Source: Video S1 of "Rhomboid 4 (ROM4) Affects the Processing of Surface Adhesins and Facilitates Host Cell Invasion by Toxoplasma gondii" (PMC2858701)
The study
The authors made conditional knockout lines of T. gondii in which the endogenous ROM4 gene is replaced and an HA9-tagged copy can be switched off with anhydrotetracycline (Atc). They test what this surface protease does in adhesin processing, motility and host cell invasion.

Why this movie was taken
It is the untreated (no Atc) example of conditional knockout clone cKO1, so the tagged ROM4 copy is not switched off. It serves as a comparison for Atc-treated parasites of the same clone, filmed separately. Freshly harvested extracellular tachyzoites were put in Ringer's medium on a glass-bottom dish coated with bovine serum albumin, at 37°C, with no host cells described. Single greyscale panel, phase-contrast microscope, 40× magnification, very low light, no fluorescent marker. 75 frames, taken at about 1 frame per second (50–100 ms exposures, 1 s between exposures), played at 7 fps. No clock or scale bar is visible in the two frames seen, and no pixel size is given. The caption cites Fig. 6A, but the matching motility figure appears to be Fig. 5A.

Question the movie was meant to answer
Do the untreated parasites move on the coated glass, and if so, what path and type of movement does each one show?

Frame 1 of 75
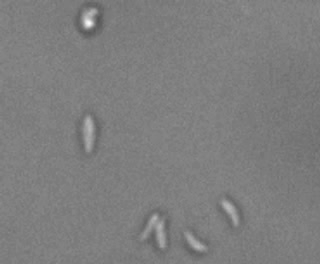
These *Toxoplasma* tachyzoites have no cilia or flagella and move by gliding, using a motor beneath their plasma membrane. From other work, micronemes secrete adhesins such as MIC2 at the apical end; myosin A, anchored in the inner membrane complex, works with short actin filaments to carry the bound adhesins rearward, driving the parasite forward. Rhomboid proteases such as ROM4 are thought to cut adhesins within the membrane, releasing them from the surface. Too little cutting could leave adhesins misplaced or attachments unreleased. Here the tagged ROM4 copy is left on, so the movie sets the baseline: on coated glass, such parasites typically circle, glide helically or twirl upright on the posterior end.

Five elongated parasites lie along the glass, their slender form intact. Two are clearly curved, the crescent shape held by subpellicular microtubules and the inner membrane complex, while the isolated one looks straighter, perhaps because its curve faces toward or away from us. Two meet at one end in a V, either by chance or perhaps as incompletely separated daughters. A compact, very refractile body could be an upright or rounded parasite, or debris. Apical ends cannot be identified, and one frame cannot show who is gliding; later positions must reveal that.

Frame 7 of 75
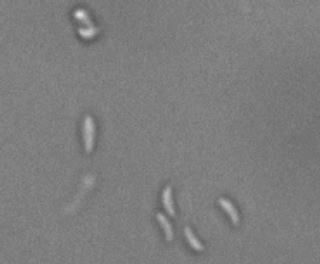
Motility is now visible, but it is uneven between neighbours. In the V pair, after about four seconds in which both members only swing some 15° the same way about their meeting ends, one parasite advances roughly a body length in about a second. It brightens as if tilting off the glass, then lies ahead of its partner, which has swung to a new angle. A sudden advance with a roll of the curved body fits helical gliding, with myosin A pulling on adhesins along the spiral cortex. Which partner jumped is uncertain, and one step does not establish a path.

The compact refractile body resolves into two parasites, so debris is ruled out. They stay close and change orientation every second, at times appearing end-on, which suggests upright twirling or flexing while one end is held.

A defocused parasite crosses the field, probably drifting above the glass, so it is weak evidence for gliding. One crescent pivots slightly; the isolated parasite and the outermost crescent stay put, perhaps attached but with the motor not engaged.

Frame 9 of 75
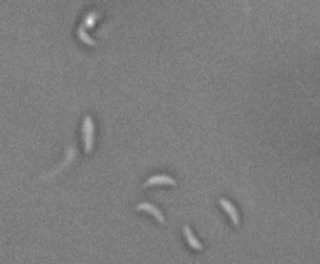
Both members of the former V pair are now gliding and have separated, so any link left between them was not a lasting one. The lower parasite mostly reshapes and pivots for a second, then advances more than half a body length with its convex side turned outward. This fits the start of circular gliding, counterclockwise in this view, the direction usually described for circling tachyzoites (PMC3906025). Its partner first advances about half a body length, mostly along its own axis, then probably swings its rear end through roughly 70° clockwise about its leading end. Its convex side stays outward throughout, so it turns on one flank rather than rolling over, probably because an adhesive contact near the front holds while those behind release. In other work a clockwise arc also begins each helical cycle (PMC3906025), but two steps cannot establish that here.

The defocused parasite moves steadily, but broadside to its long axis, which strengthens the case for drift over gliding. The compact pair keeps tilting and turning without leaving its spot, one member again nearly end-on, so flexing or twirling on a held end remains likely. The other three barely move, so motility is still cell by cell.

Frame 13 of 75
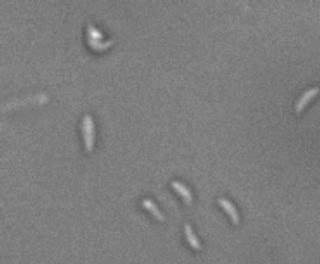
The upper of the two separated parasites shows this interval's clearest gliding: it rears almost end-on within a second, then comes down nearly a body length farther on with its curve reversed. It reverses its curve again in the next second, then pauses. Rolling over while advancing fits helical gliding, probably because myosin A pulls adhesins along a spiral track while older contacts release.

The lower parasite stops travelling and only straightens in outline, one end brightening as if lifting or rolling. I called its advance the start of a circle; that was premature.

In the compact pair, one crescent swings counterclockwise while its partner tilts in and out of end-on view. The pair also shifts by a fraction of a body length, so its anchorage is not fixed.

A newcomer enters in better focus, but moves partly sideways in roughly the same direction as the defocused parasite, so shared fluid drift remains possible. The other three hold still, suggesting attachment without productive motor force.

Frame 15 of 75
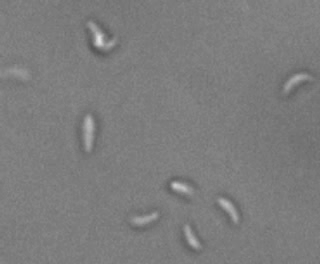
Both former V partners now swing around one nearly stationary end instead of travelling. The upper one turns its free end counterclockwise in the first second, then shortens and brightens at the held end, as if tilting. The lower one hardly moves at first, then its raised end comes down through roughly 70° counterclockwise while the opposite end stays near its old spot. Motor force that turns the body about a lasting contact would explain this, probably because adhesins release at one end but not the other. It resembles part of a twirl or roll; two seconds cannot distinguish these.

The compact pair opens into a hook, still overlapping at one corner, so both members flex around a shared region.

The newcomer and the defocused parasite again shift broadside the same way, both rotating clockwise. The defocused one moves farther, as expected if flow is faster above the glass. Drift is now the better reading for both. The three still parasites rule out stage movement and remain firmly attached.

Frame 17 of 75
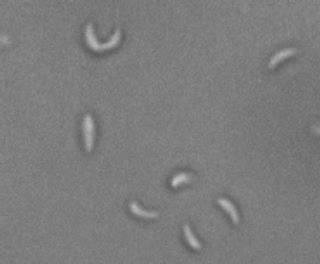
The two former V partners keep turning on nearly fixed ends, but in opposite senses, and neither travels. The upper one swings its free end counterclockwise again, by roughly 45° over two seconds. Its short, bright outline suggests the body is still tilted off the glass, so the case for an upright twirl grows. The lower one first bows, then lifts its free end clockwise, undoing much of its previous sweep. Such rocking argues against a steady twirl in this cell. Probably the motor is turning the body against a persistent adhesive contact, with other contacts catching and releasing.

The compact pair opens from a hook into a smooth U, joined at its base, and the bright overlap fades as both come to lie flatter. They may be daughters still linked at their posterior ends, though adhesion would look the same.

The newcomer and the defocused parasite keep moving broadside in nearly the same direction, supporting drift. The three still parasites have not moved.

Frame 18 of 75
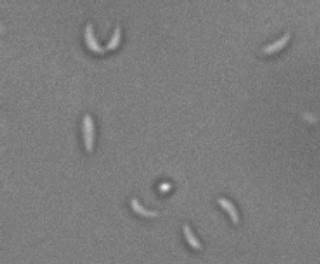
The upper former V partner stands up on the glass: its short, tilted body becomes a compact, very refractile spot within a second, the view expected looking down its long axis. Upright posture is the starting position for twirling, so that reading strengthens, but an end-on body hides its rotation. The spot also lies about a third of a body length beyond the end that seemed held, so that contact has slipped or been replaced, probably as some adhesins released and others took the load. It could equally be rearing mid-helix, as before its earlier advance. Its lower neighbour only lifts slightly.

In the compact pair, one member steepens while its partner stays put, and a notch now separates them at the base. They are two bodies meeting end to end, still linked or stuck together.

The newcomer's curve straightens and begins to reverse while it shifts broadside, nearly keeping pace with a second defocused parasite that has just entered; the earlier one has left view. Shared flow explains the shift; the roll may be passive tumbling or its own motor. The other three remain still.

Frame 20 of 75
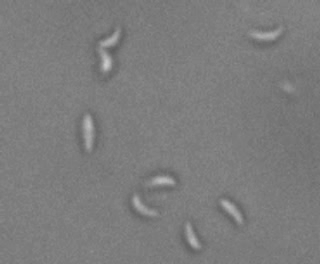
The compact pair behaves like two parasites on a hinge. It keeps its U for a second, then one member ends up pointing nearly the opposite way, roughly 150° round, while its partner only leans over. Their meeting point barely shifts through this large swing, favouring a physical link, perhaps between posterior ends of daughters, though adhesion remains possible. The swung member's bright end suggests it is still tilted, so it may have passed above the glass.

The upper former V partner stays upright for another second, shifts about a quarter body length, then lies flat across that spot. Standing was brief, so the case for sustained twirling weakens; motor-driven rearing with contact turnover fits better, possibly a helical turn with little net travel.

The newcomer turns clockwise and now lags well behind the defocused parasite, perhaps because it is settling into slower flow or touching the glass. The outermost crescent straightens and shifts slightly, its first hint of rolling; the isolated parasite stays fixed.

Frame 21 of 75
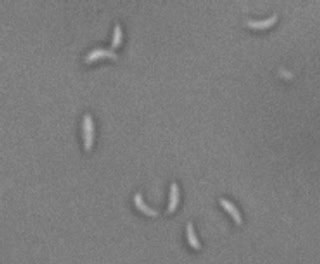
The compact pair moves as a linked unit: its joint shifts about half a body length within a second, yet the two members stay end to end. One turns roughly 40° counterclockwise about its free end, which holds its place, while the other sweeps nearly a right angle clockwise. This favours a real link, perhaps posterior ends of daughters, and shows that the hinge itself is not anchored to the glass. One member's motor may be dragging the joint against a contact at its far end.

The upper former V partner moves more than half a body length and turns about 90°. Its outline now roughly continues its earlier arc, convex side outward, which fits a short clockwise glide; a pivot about one end combined with a roll would look similar. Its lower neighbour hardly moves.

The newcomer nearly matches the defocused parasite again while keeping its posture, so its lag did not mark attachment, and drift remains the better reading. The other attached parasites stay put.

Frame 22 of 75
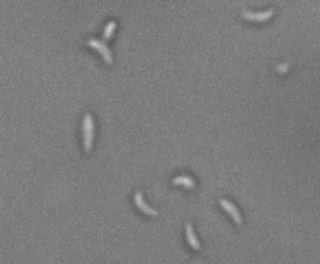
The compact pair changes how its members touch, which weakens the case for linked daughters. The crescent turns roughly 45° clockwise, pivoting near the end that met its partner a second ago. The partner shortens and brightens as if tilting, and its base now meets the crescent's convex side instead of that end. A fixed posterior joint should not slide along the body, so sticky surfaces or simple crowding now fit better, although a tilted member overlapping in projection could still hide a link. My note that this was a real link was too confident.

The upper former V partner probably pivots about its upper end: its other end sweeps counterclockwise and brightens while the outline shortens. That path does not continue the clockwise glide I suggested, so catch-and-release turning with partial lifting is the better reading. Its lower neighbour and the other attached parasites barely move.

The newcomer and the defocused parasite again shift in nearly the same direction, and the latter now looks almost end-on, consistent with tumbling during drift.

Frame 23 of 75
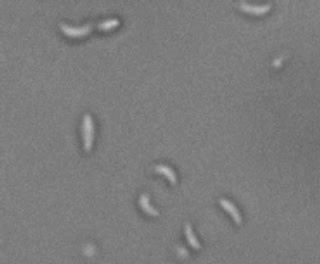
The compact pair makes its largest move yet: the crescent travels about a body length within a second. Its trailing end finishes near where its leading end had been, and its curve reverses, as expected if myosin A drives a helical glide. Its partner turns roughly 45° clockwise about its far end, so its near end follows the crescent. The two again lie end to end, with at most a narrow gap, so a flexible link is plausible again. The mid-body contact I took against it may have been overlap in projection, but sticking or chance remain possible.

The upper former V partner advances more than half a body length, its rear reaching the place its front had occupied, and lies flatter. It turns clockwise, opposite to the counterclockwise circle its curve predicts, so a forward step with a roll fits better. Its lower neighbour lifts its upper end while the other stays held.

The other three remain still, while the newcomer and defocused parasite keep drifting together.

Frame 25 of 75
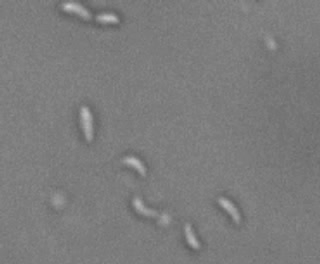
The upper former V partner now gives the best evidence so far for helical gliding. Its crescent reverses its curve within a second while shifting about 0.6 body length, then reverses back while advancing nearly a full one. The first step is broadside, as if the body rolls over sideways; the second runs roughly along its axis. Alternate roll and advance is what myosin A pulling adhesins along a spiral track should produce: in other work a helical cycle is a glide with a half-roll, then a lift and a flip back (PMC3906025). The first step also runs partly against the movement of the drifting bodies, so flow cannot explain it, although rotation between frames is unseen.

The isolated parasite, fixed until now, tilts slightly and shifts about 0.3 body length in the second interval, almost lengthwise. Its motor may have engaged, but flow acting on a slipping attachment could do the same.

The compact pair stays end to end as one crescent rolls over and swings, consistent with a flexible link or sticking. The lower V partner appears to flatten onto the glass; the round body at its tip is a defocused drifter passing by. Both outer crescents stay put.

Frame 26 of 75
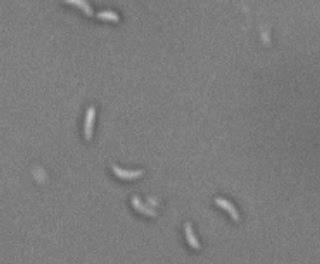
The upper former V partner rolls again but gains little ground: its crescent flips its curve within a second while one end stays almost in place and the other swings out by nearly half a body length. Part of that shift runs against the movement of the drifting bodies, so its motor is the likelier cause. Earlier flips came with longer advances, so rolling and forward travel are not tightly coupled, perhaps because one adhesive contact held this time.

The isolated parasite tilts about 15° clockwise around its lower end, its free end moving across the flow rather than with it. That makes motor engagement more likely than I allowed, though a passive wobble on one contact remains possible.

The defocused drifter slips past the lower V partner without moving it, confirming that it floats above the glass. Drifters move in similar directions at different speeds, as expected at different heights. The compact pair stays end to end while one member slides partly out of view.

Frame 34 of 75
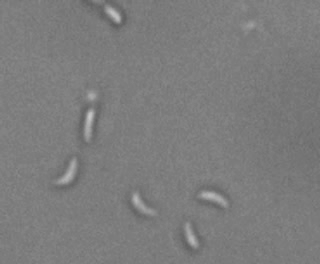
The upper former V partner completes a multi-step glide, travelling about two body lengths over roughly eight seconds. Its crescent flips to convex up and back again as it advances, then straightens and stands steeply beside the isolated parasite within a second. That turn could be about 80° clockwise or 100° the other way. Paired rolling and progress support helical gliding, with myosin A probably pulling adhesins while older contacts release behind. A drifter briefly overlaps it, but the drifter continues upward while the parasite turns downward, so flow cannot account for the path.

The outermost crescent, long attached and still, suddenly advances about half a body length along its axis between the last two frames and turns roughly 25° counterclockwise, convex side outward. Its motor has probably engaged, perhaps starting a circle; a slip with the flow remains possible after one step.

The isolated parasite barely changes, so I leaned too far toward motor engagement; its brief bend at one tip is the passing drifter. The lower V partner stays attached. In the compact pair, the visible member turns clockwise, still end to end with its mostly hidden partner.

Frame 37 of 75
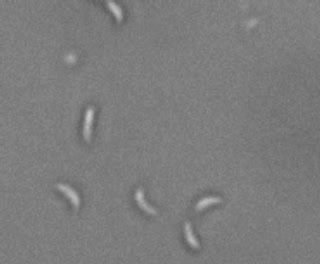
The upper former V partner remains the most motile cell, but its glide breaks off into a turn. It first advances about half a body length toward its lower end, turning clockwise with its convex side outward, as in a short arc. Within the next second it shifts back about half a body length and its convex side faces the isolated parasite, then it nearly stops. Either it rolled while turning clockwise, or it pivoted counterclockwise past a right angle; one-second sampling cannot tell. The backward shift opposes the steady drifter, so myosin A-driven force on changing adhesive contacts is the likely cause.

The outermost crescent turns roughly 40° counterclockwise over three seconds, briefly looking straight as if rolling. The direction still fits circling, but its centre barely advances, so a pivot on a held contact is now likelier.

The lower V partner only flexes its upper end; the isolated parasite and the other outer crescent stay attached and still. The compact pair's visible member turns slightly clockwise, with its partner now essentially out of view.

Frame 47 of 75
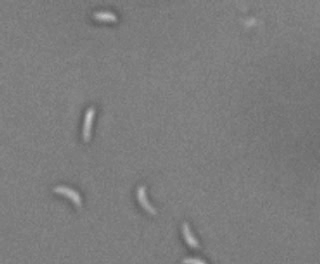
The outermost crescent, which had seemed only to pivot, makes the clearest helical glide so far, threading down between the lower V partner and the lowest attached crescent to the edge of view. Its convex side flips from up to down and back as it advances, and again past the gap. That is what sampling a rolling crescent once every second or two should show, with myosin A dragging adhesins along a spiral cortex. It covers roughly two body lengths net in eight seconds, along a winding path nearer three, while a drifter moves largely the opposite way, so flow cannot carry it. The two neighbours stay attached as it passes; the lower V partner rocks by about 15° and partly back, so their adhesion resists a close encounter. The glider then lies flatter at the edge.

The compact pair's visible member swings about 45° counterclockwise into full view, mostly in one step, with no partner at either end. Their contact was therefore not permanent, which weakens the linked-daughter idea.

The upper former V partner has stopped: it turns only about 15° counterclockwise without travelling, still well apart from the glider. The isolated parasite stays fixed.

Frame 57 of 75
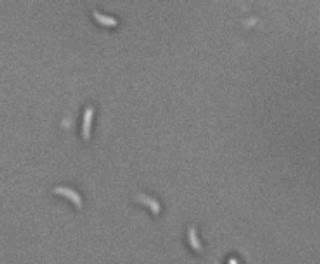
The gliding outermost crescent changes from travelling to standing. At the edge of view it advances about a body length in three seconds, convex side outward, turns steeply, then becomes an end-on spot and stays nearly in place for about five seconds. A held, twirling posture is plausible, though end-on and partly cut off, the body hides any spin.

The lower V partner, now the central crescent, breaks its long hold. Within a second it steps about three-quarters of a body length along its axis, its rear reaching the place its front had occupied. It then rears end-on near that spot and lowers its body back toward its old position with the curve reversed. The forward step runs against the drifter's direction, which suggests motor force; the free end settles back along that direction, so flow could have helped lower it. Lasting attachment therefore did not mean an inactive motor.

The compact pair's remaining visible member tilts for about three seconds, lies down again, and flips its curve once in the last second without travelling, so rolling alone does not produce progress. The lowest attached crescent rocks slightly; the isolated parasite and the upper former V partner remain still.

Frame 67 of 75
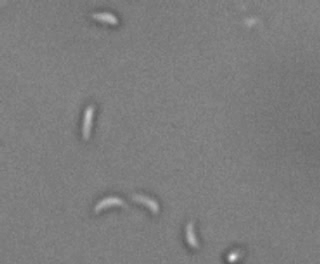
The upper former V partner, parked and quiet for about 25 seconds, restarts its helical glide. Within about two seconds its rear end reaches the place its front had occupied and its convex side flips downward. A second later the curve flips back up, and it then advances roughly half a body length toward the central crescent, ending with their tips almost touching. This path runs opposite to the passing drifter, so motor force is needed, probably myosin A pulling on newly engaged adhesins after the holding contact let go. Its long stop was therefore a pause, not a lasting arrest.

The outermost crescent, at the edge of view, has now stood end-on for about 15 seconds, its bright tip wobbling over a small area, several times more than the attached isolated parasite jitters. That strengthens the case for upright twirling, though its spin is still unresolved.

The compact pair's visible member rolls, stands upright for at least a second, then lies down in place. The central crescent only flexes its free end, the lowest one rocks, and the isolated parasite remains still.

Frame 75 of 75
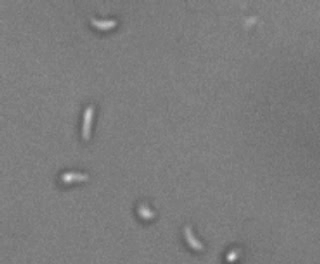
The upper former V partner extends its helical glide, leaving its near tip contact with the central crescent. First the end beside that neighbour brightens as if lifting. Within two seconds the cell shifts about a body length and swings nearly upright in the plane of the glass. It then turns back, flips its curve, pauses for about two seconds and advances again with its leading end raised. Myosin A is probably moving it from contact to contact, with each pause marking an adhesion that holds. No drifter crosses at this time to gauge the flow, but the turns and reversals are hard to explain by a steady current.

The central crescent rolls over, then rears almost end-on, tips half down for a second and rears again, shifting slightly each time, so it rocks on its contact rather than standing steadily. The outermost crescent, standing at the edge for over 20 seconds, leans to one side, then the other, as twirling would produce, though a wobble remains possible. The compact pair's visible member rolls over once in place.

Over the whole movie, these untreated parasites move in bursts of helical gliding, rolling and standing, with no completed circle; the isolated one never travels.

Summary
*Toxoplasma* tachyzoites glide by coupling secreted adhesins to a submembrane actin–myosin A motor. From other work, rhomboid cleavage helps release those adhesins. Motor, adhesins and cleavage are inferred here.

Over roughly 75 s, the untreated parasites moved in uneven bursts. By about 8 s the V pair had separated. At about 17–22 s the upper partner reared, lay down and pivoted; by about 36 s it had travelled several body lengths with repeated curve reversals. It then parked for about 25 s and restarted at about 63 s. Its lower neighbour, later the central crescent, mostly flexed while held, then at about 51 s stepped forward, reared and settled back, and reared again at the end.

The outermost crescent held still for about 33 s, glided between two attached neighbours to the edge (about 34–47 s), moved along it, and stood there for over 20 s.

The compact pair flexed together, then one member left view. The isolated parasite only tilted and shifted about 0.3 body length.

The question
The movie answers this partly. Movement is clear: several untreated parasites actively changed position on the coated glass, some against drifting bodies. Short helical glides are the best-supported path (upper V partner, frames 23–37 and 63–75; outermost crescent, 37–47), because advances came with reversals of the crescent's curve. In other work a helical cycle is a clockwise arc with a half-roll, then a lift and a flip back (PMC3906025). Pivoting, rolling and standing on one end also occurred (frames 17–22 and 47–75). No circle was completed, and my early circling call failed.

Twirling is likely for the outermost crescent at the edge: its tip wobbles far more than an attached cell jitters, but spin about an end-on body is unresolved at one frame per second. Exits from view and motion between frames limit the exact paths. This movie alone cannot show what ROM4 does.

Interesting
1. Parasites switch between holding and gliding. The outermost crescent stayed attached for about 33 s before moving, and the upper V partner glided, parked for about 25 s and glided again. Stable adhesion may await motor activation or contact release. The switching is fairly certain, its cause is not. Calcium-reporter imaging combined with interference reflection microscopy could show which comes first.

2. Rolling and travel can separate. The pair's remaining member repeatedly reversed its curve with little net progress (frames 56–75). A persistent contact may turn motor force into rotation. I am moderately sure; passive wobble could contribute, and no drifter was in view to gauge flow over the last several seconds. Fast three-dimensional imaging, traction measurements and actin or myosin A inhibition would test this.

3. The compact pair behaved like a flexible hinge (frames 17–26), then no partner was visible at either end (from frame 43). This could be incompletely separated daughters or sticky surfaces. Confidence is low. Mixing two differently labelled populations would help: frequent mixed-label pairs would favour sticking, while imaging a shared membrane or residual body would favour sisters.

